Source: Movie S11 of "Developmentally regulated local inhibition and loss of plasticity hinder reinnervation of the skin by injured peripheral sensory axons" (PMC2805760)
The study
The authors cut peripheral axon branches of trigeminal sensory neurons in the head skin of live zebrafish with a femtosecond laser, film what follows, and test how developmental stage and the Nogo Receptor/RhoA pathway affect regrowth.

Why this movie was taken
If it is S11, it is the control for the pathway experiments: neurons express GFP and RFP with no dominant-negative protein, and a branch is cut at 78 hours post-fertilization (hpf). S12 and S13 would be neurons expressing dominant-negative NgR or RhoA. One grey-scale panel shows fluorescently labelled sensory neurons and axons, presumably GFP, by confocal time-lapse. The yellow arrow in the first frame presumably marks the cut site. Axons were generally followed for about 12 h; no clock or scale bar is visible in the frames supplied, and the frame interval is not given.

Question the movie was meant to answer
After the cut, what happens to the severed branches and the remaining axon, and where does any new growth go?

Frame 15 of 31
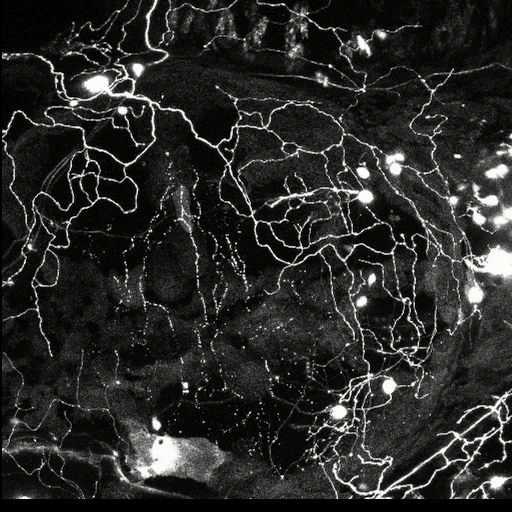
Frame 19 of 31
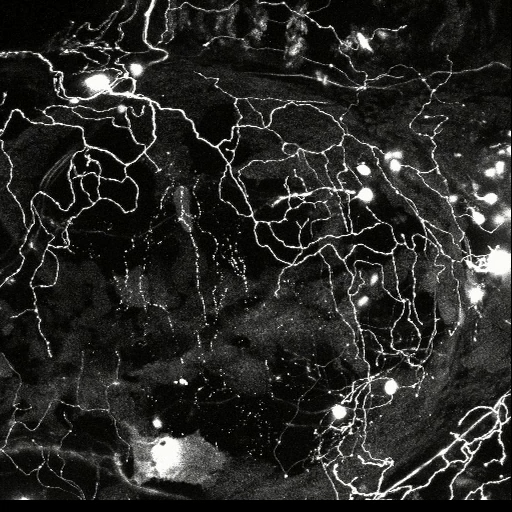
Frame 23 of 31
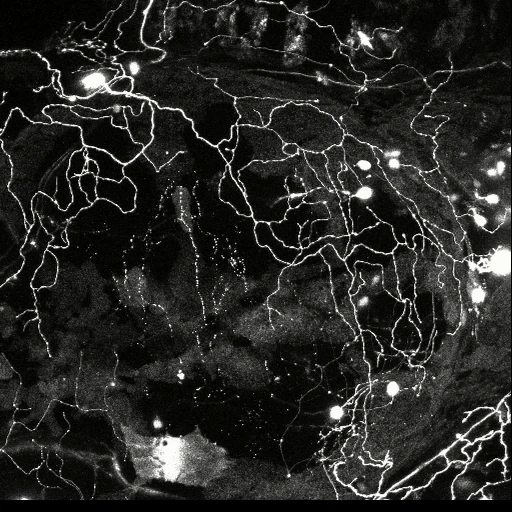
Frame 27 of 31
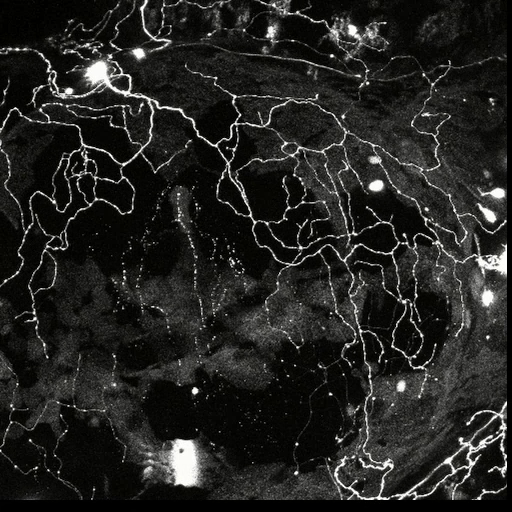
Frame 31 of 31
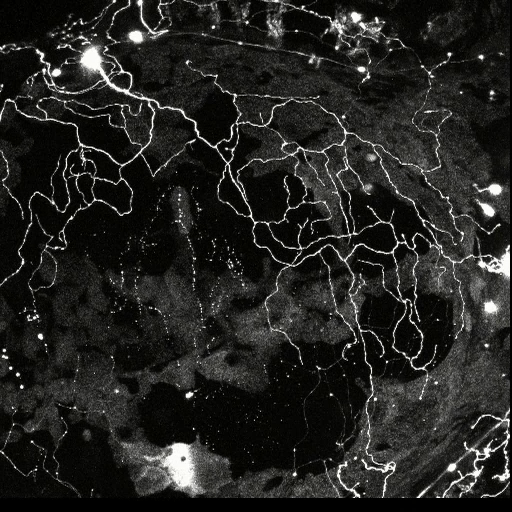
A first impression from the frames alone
Sprout from an uncut axon turns sharply at the debris border, touches the intact trunk and withdraws. Seen in the frames: a process from a thin uncut axon reaches the uppermost debris by frames 17-19, stalls, turns sharply at frames 20-21, crosses the cut gap, touches the intact trunk about frame 26, draws back by frame 27 and nearly reaches it again at frame 31. Established: growing trigeminal peripheral axons repel one another on contact. Inference: the stall and turn suggest a guidance boundary at the vacated territory rather than loss of growth capacity. The withdrawal suggests that contact repulsion still operates in an injured larva. An uncut axon can respond to both cues within one run, which the background does not describe.

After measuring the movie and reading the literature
Injured neuron's own sprout turns, touches sibling branch
After a skin nerve branch is cut, one new sprout turns sharply at the edge of the debris and appears to touch a neighbouring branch for one frame, but the paper's own tracing shows sprout and branch as parts of the same injured neuron, so this is mostly the avoidance behaviour the paper already reports.

What cannot be tested comes first: these are single-colour projections without an uncut control, so true contact, cell identity from pixels alone, and the cause of the turn are open. The event is one sprout in one larva.

After a trigeminal branch is cut, the severed arbor breaks up and leaves debris between two intact branches of the same trunk. New growth begins left of the trunk at frames 10-11, meets the left intact branch at frames 14-16, and a process emerges beyond it at frame 17. It reaches the debris edge at frame 18, is forked there at frames 19-20, and continues from frame 21 at roughly a right angle (86-104 degrees). At frame 26 a faint bridge links it to the right intact branch. At frame 27 there is a gap of about 7 px, and by frames 29-31 the tip is back within about 2-4 px. Frames 7-31 show no drift or splice. The described path is right.

The identity is not. Fig. 4A, a tracing that matches this movie, draws the V in red as part of the injured neuron after twelve hours. On the authors' reading, sprout and trunk are one cell. Sharp turning and stalling at the former territory after a 78 hpf cut are stated in the text, so the turn is the paper's result, not a new response of an uncut axon. The second leg lies inside the authors' denervated area, so avoidance is incomplete, and the first leg follows the edge of a grey skin cell, which is a partial confound.

The reason for the withdrawal is undecided. In three movies I counted five new contacts with other branches or tips: four end kept, one is lost after a frame, and one of the kept four parted briefly at frame 14. The kept ones include a 78 hpf sprout that reverses above debris and joins a sibling branch (Fig. 2H-I) and a dominant-negative RhoA sprout, each followed for only three frames. Pointing the other way, another RhoA sprout drew back near a sibling branch without a visible touch, and retraction after touching self or non-self axons is the usual response in uninjured embryos. A single retraction would therefore be ordinary even if repulsion caused it.

What remains is a narrow question: whether regrowing larval sprouts tolerate their own neuron's branches and close loops. Few, short examples point that way; I give it 18%. The original finding is mostly in the source paper and scores low.

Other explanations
1) Sprout from an uncut neighbour, as the first reader wrote (about 15%). For: it starts beside a separate round bright body and crosses the left branch. Against: Fig. 4A traces it into the injured arbor; the paper finds very little sprouting of uninjured axons at 78 hpf.
2) The V is a collateral of the left intact branch and the thin process merely ends there (about 20%; still the injured neuron, so compatible with the best explanation). For: the far-side process appears one frame after contact, at that point.
3) Contact repulsion causes the withdrawal at frame 27 (about 35%). For: retraction is the commonest wild-type embryo response; a tip also parts at frame 14; a DN RhoA sprout draws back near a sibling. Against: the tip returns to 2-4 px in three frames; 4 of 5 contacts end kept.
4) Epidermal cell edge guides the turn (about 25%). For: sides of leg 1 are 34 and 12 grey levels at frame 21, 25 and 5 at frame 26. Against: leg 2 has grey on both sides (33 and 32 at frame 21).
5) Overlap in projection, no touch (about 30%). For: no z data, faint bridge. Against: Fig. 1 legend says arbors lie mostly in one plane.
6) Drift, splice or repeated frames: rejected for frames 7-31.
Rivals 2-5 concern different parts and need not sum to 100.

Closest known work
PMC2805760 (opened, source): the same turn, same movie, sprout traced as the injured neuron. Left over: the touch and withdrawal.
PMC9596160 (opened, passages): nearest for the withdrawal. In wild-type zebrafish embryos, retraction is the most common response to contact with self or non-self peripheral axons; klc4 mutants often fasciculate. Same: retraction after self-contact. Differs: uninjured embryonic Rohon-Beard axons, not regrowth at 78 hpf. Left as new: only whether regrowing larval sprouts keep contact with their own branches, on a few short examples.
PMC2726581 (opened, passages): axotomy method; death of one epidermal cell over the cut in about half of experiments.
PMC3780720 (opened; my word search for repulsion, sprouting and contact gave no match, which is not a full reading).
PMC2959082 and PMC3101194: search openings only, not opened.

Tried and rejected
Shortest-path profiles for frames 21-25, 27 and 28 detoured through other bright axons and were dropped as a contact measure. Connected-component gaps failed in frames 25 and 30 (no component found) and missed the faint bridge in frame 26. The box-linking test replaced them. Epidermal-edge guidance was measured and fits leg 1 but not leg 2. Turn rate in uncut larvae, the first reader's refuting test, cannot be measured: no uncut axotomy control among the movies opened. Contact in 3D cannot be tested from projections.

